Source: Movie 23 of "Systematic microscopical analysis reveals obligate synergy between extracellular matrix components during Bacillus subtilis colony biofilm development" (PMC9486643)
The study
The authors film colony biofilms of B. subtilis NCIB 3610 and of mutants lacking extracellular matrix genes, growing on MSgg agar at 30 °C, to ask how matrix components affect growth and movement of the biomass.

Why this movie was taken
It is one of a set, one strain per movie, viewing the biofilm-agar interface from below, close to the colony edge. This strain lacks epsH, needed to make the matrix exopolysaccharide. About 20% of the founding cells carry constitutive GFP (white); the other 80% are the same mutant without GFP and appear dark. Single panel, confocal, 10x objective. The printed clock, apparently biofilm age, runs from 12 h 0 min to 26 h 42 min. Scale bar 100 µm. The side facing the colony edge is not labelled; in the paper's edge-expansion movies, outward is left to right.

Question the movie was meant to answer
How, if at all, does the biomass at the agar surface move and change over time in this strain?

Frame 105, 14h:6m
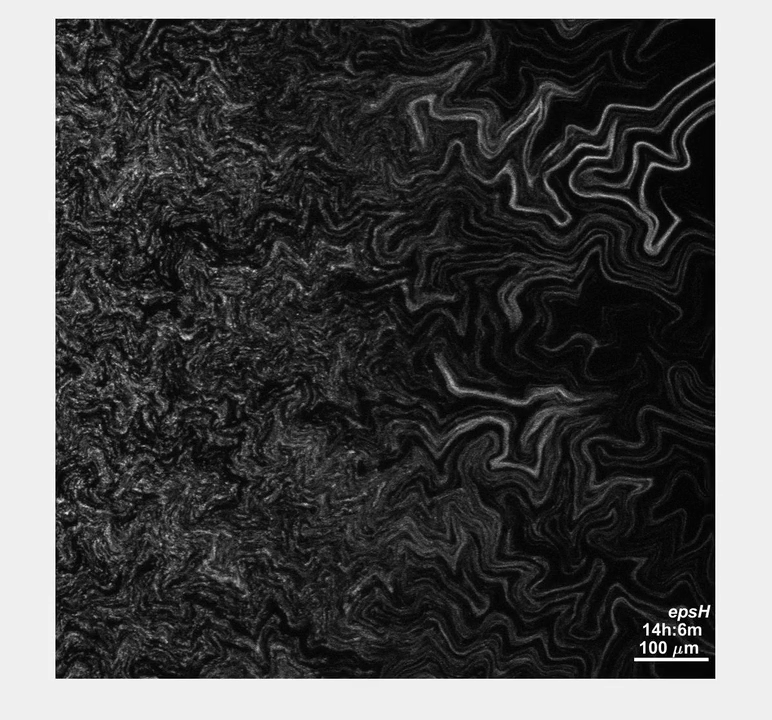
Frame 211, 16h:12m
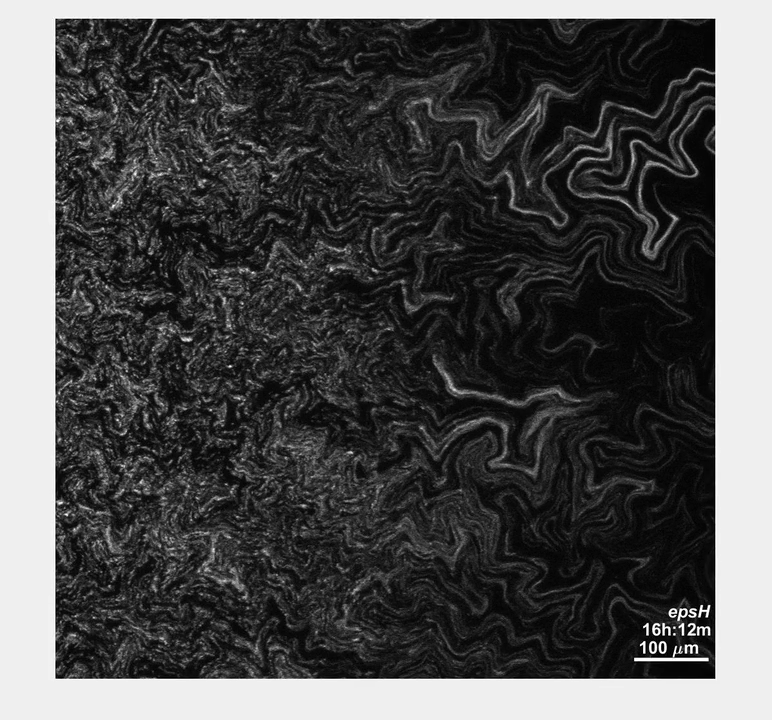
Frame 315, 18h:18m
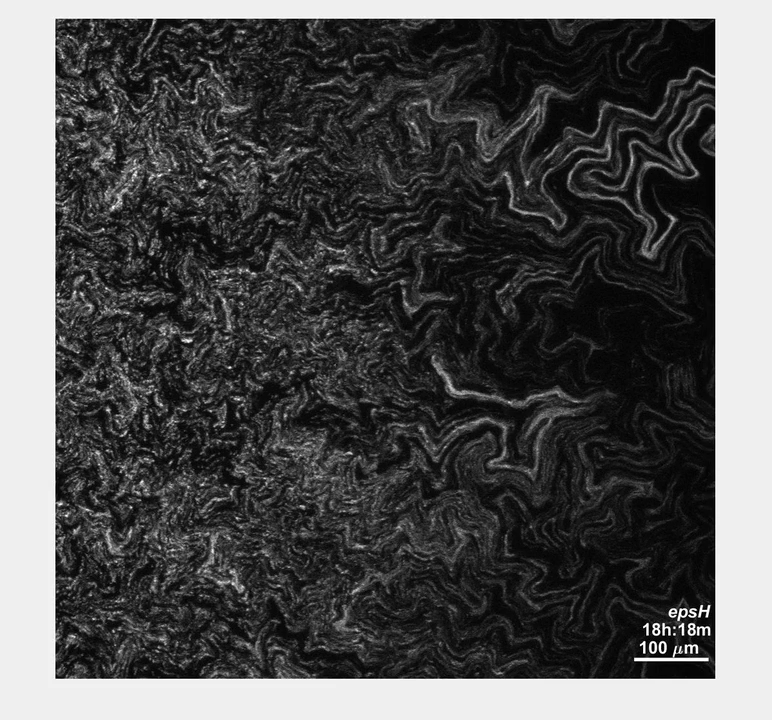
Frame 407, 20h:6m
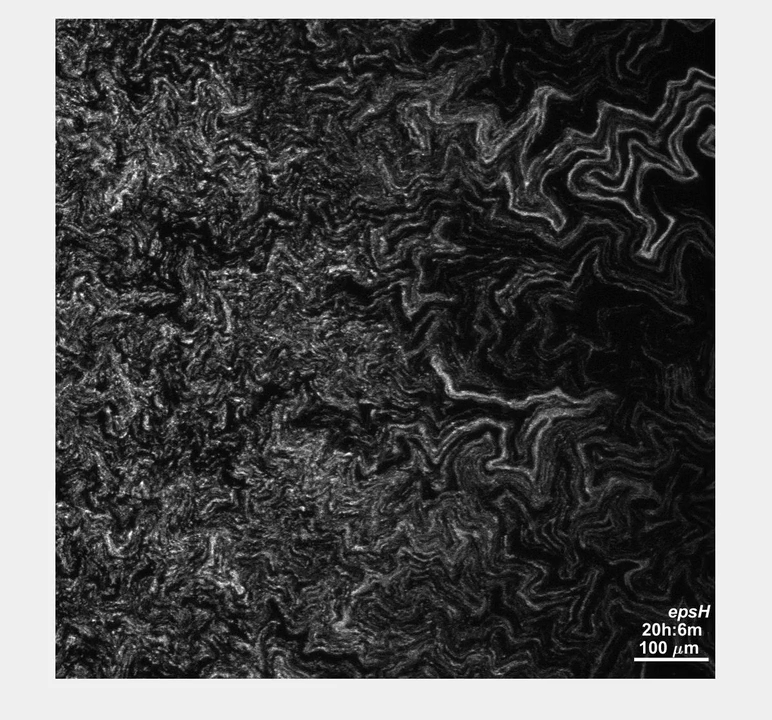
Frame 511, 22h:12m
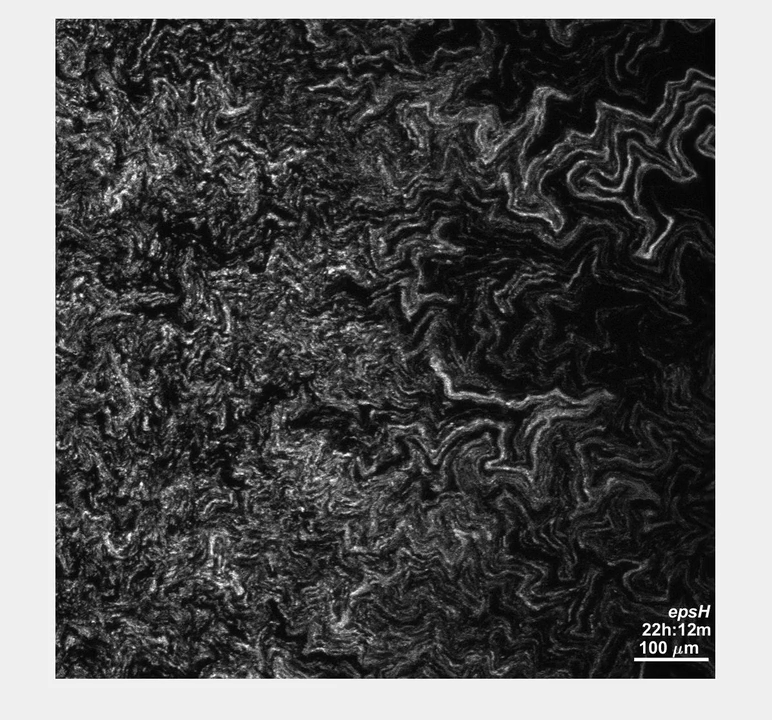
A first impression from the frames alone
Fine crinkling appears to spread outward as a delayed second wave inside folds that are already set. Seen in frames: smooth intermediate swirls become finely toothed and speckled at about 13-15 h. Patches slightly farther out follow at about 16-18 h, and the outer hairpins turn wavy only at about 20-22 h. The main bends stay fixed while this happens. The notes describe the crinkling zone by zone but do not treat it as one ordered outward progression, or as a second, much shorter fold scale. Established knowledge: in a compressed filament or sheet, a stronger elastic support or lateral attachment favours a shorter buckling wavelength. Inference: chains may first buckle as loosely held bundles. Later, residual elongation or squeezing could act on a mat more firmly attached to the agar or to its neighbours, by TasA, BslA or crowding, since exopolysaccharide is absent. Chain separation into shorter pieces, or a gradual change of focus across a tilted field, could give the same sequence.

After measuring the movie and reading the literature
Smooth cell strands fray, earlier in older parts
In one bacterial colony lacking a matrix sugar, smooth strands of cells became uneven and broken-looking, on average earlier in the older inner part than near the edge, and the pictures show fraying rather than a second wave of tiny folds.

Chains of Bacillus subtilis grow out from a colony, buckle and pack into a folded mat. The first reader saw fine crinkling spread outward through set folds and proposed a second, shorter-wavelength buckling.

Two tests went against a travelling wave. Outer bands lose line coherence together, reaching half of their own drop at 17.1-18.0 h. Strand by strand, onset is not ordered outward (p 0.36). What remains is an average order: coherence crosses 0.50 at 16.5 h in band 6 and 22.5 h in band 10, and tile crossing times rise outward (rho 0.46). The inner half was already rough at 12 h. Drift, noise and blur do not explain the change.

Nor is it clearly crinkling. Of 24 outer strands followed from 16.2 h, 23 become more uneven in brightness and 15 gain gaps, while mean brightness rises. Sideways waviness also seems to rise in 23 of 24, but strands chosen in the last frame and followed backwards show the opposite in 13 of 14, so the rise comes from choosing the strands. Unevenness keeps its direction both ways. Simulated crinkling leaves brightness even in at least 22 of 24 strands; simulated breaks do not. No shorter wavelength appears, though buckles below about 5 um would be missed. Crops show hairpins fraying into dashes on kept backbones.

Coherence also falls in all three other agar-side mutants opened, so loss of exopolysaccharide is not required. The outward order repeats in one of three (sipW). Gaps occur in 9 of 22 sipW and 5 of 16 tapA strands, but 0 of 8 in tapA tasA. Breakup should not be claimed for that strain.

I favour age-related loss of strand continuity in a mat that has nearly stopped moving. Age is inferred: crossings imply roughly 30-55 um/h, near the epsH edge speed of about 45 um/h read from Fig. 3C. The cause is untested. The main rival is thickening, because the movies are maximum projections. A simulated overlay reproduces much of the roughness but no gaps; overlay with dimming is still possible. Raw z-slices would decide.

The source paper reports no concerted motion in these mutants and says they cannot maintain small-scale features, but does not describe this change. The nearest paper found shows sporulation activity retracing the edge's path about 12 h later. Secondary buckling of chains is known. The finding is a modest ageing effect in one field; the buckling mechanism is not supported.

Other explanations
1. Thickening seen through maximum projection (about 25%). Movies are projections of z-stacks, 3.87 um steps. For: a simulated overlay of a second layer raises unevenness (0.154-0.218; real 0.264) and tracked offset (0.59-0.70 px; real 0.75) without any folding. Against: it gives gaps in 0 of 24 strands; real 15 of 24. Scattering, display scaling or a shifted z-range could dim strands, so overlay plus dimming is not excluded. For tapA tasA (0 of 8 gaps) this rival does at least as well as fraying.
2. Second, shorter-wavelength buckling (about 8%). For: tortuosity rises; simulated crinkling matches offset (22 of 24 at 1.5 px amplitude). Against: crinkling gives neither unevenness nor gaps; no new spectral peak; the offset rise reverses with backward selection. Buckles below about 5 um could be missed, and breakup plus slight crinkling remains possible.
3. Focus or tilt (about 5%): blur raises coherence, fine structure persists between time points, stacks were projected; loss of z-range not excluded.
4. Noise or display gain alone (<3%): checks.
5. Sporulation wave: not a competitor but a possible cause; no marker here.

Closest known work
PMC12919038 (passages opened): nearest. In B. subtilis biofilms the position of maximal sporulation activity retraces the earlier path of the colony edge about 12 h later. Same: a late change that follows the edge from within. Differs: gene reporters for sporulation in other strains, not strand texture; no link to sporulation tested here.
PMC6533293 (passages opened): chains buckle at a critical length set by friction, with secondary buckling and sequential folding. Same: folding chains; differs: folding during growth, not late roughening inside set folds.
PMC9486643 (source, opened): same movies; see above.
PMC4403855 (abstract opening only): bundles and loops at the edge.
PMC13277317 (abstract opening only): sigma-D autolysins separate chained cells; possible mechanism.
Left as new: only the description of strand fraying in the stationary agar-side layer of epsH, with a loose inside-out order.

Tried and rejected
Sideways offset as proof of crinkling: rejected, it mirrors under backward selection (13 of 14), and breaks or overlay alone raise it to 0.36-0.62 or 0.59-0.70 px. My earlier statement that a small waviness increase is real is withdrawn. Half-drop time as a front marker: nearly simultaneous in bands 6-9. Strand-level onset against position: no order in epsH (p 0.36); in sipW rho -0.42, p 0.06, opposite to a front; in tapA rho -0.22, p 0.48. Fine-to-coarse power: uninformative. Horizontal streaking from loose swimming cells: ratio fell 1.35 to 1.18 in the outer zone; middle zone rose 1.28 to 1.49, unexplained. Inner-zone ridge metrics: too few long ridges and no trend. Breaks simulation does not match everything: it gives too small an offset and, at matched unevenness, fewer gaps. Failed scripts: checks, rerun.

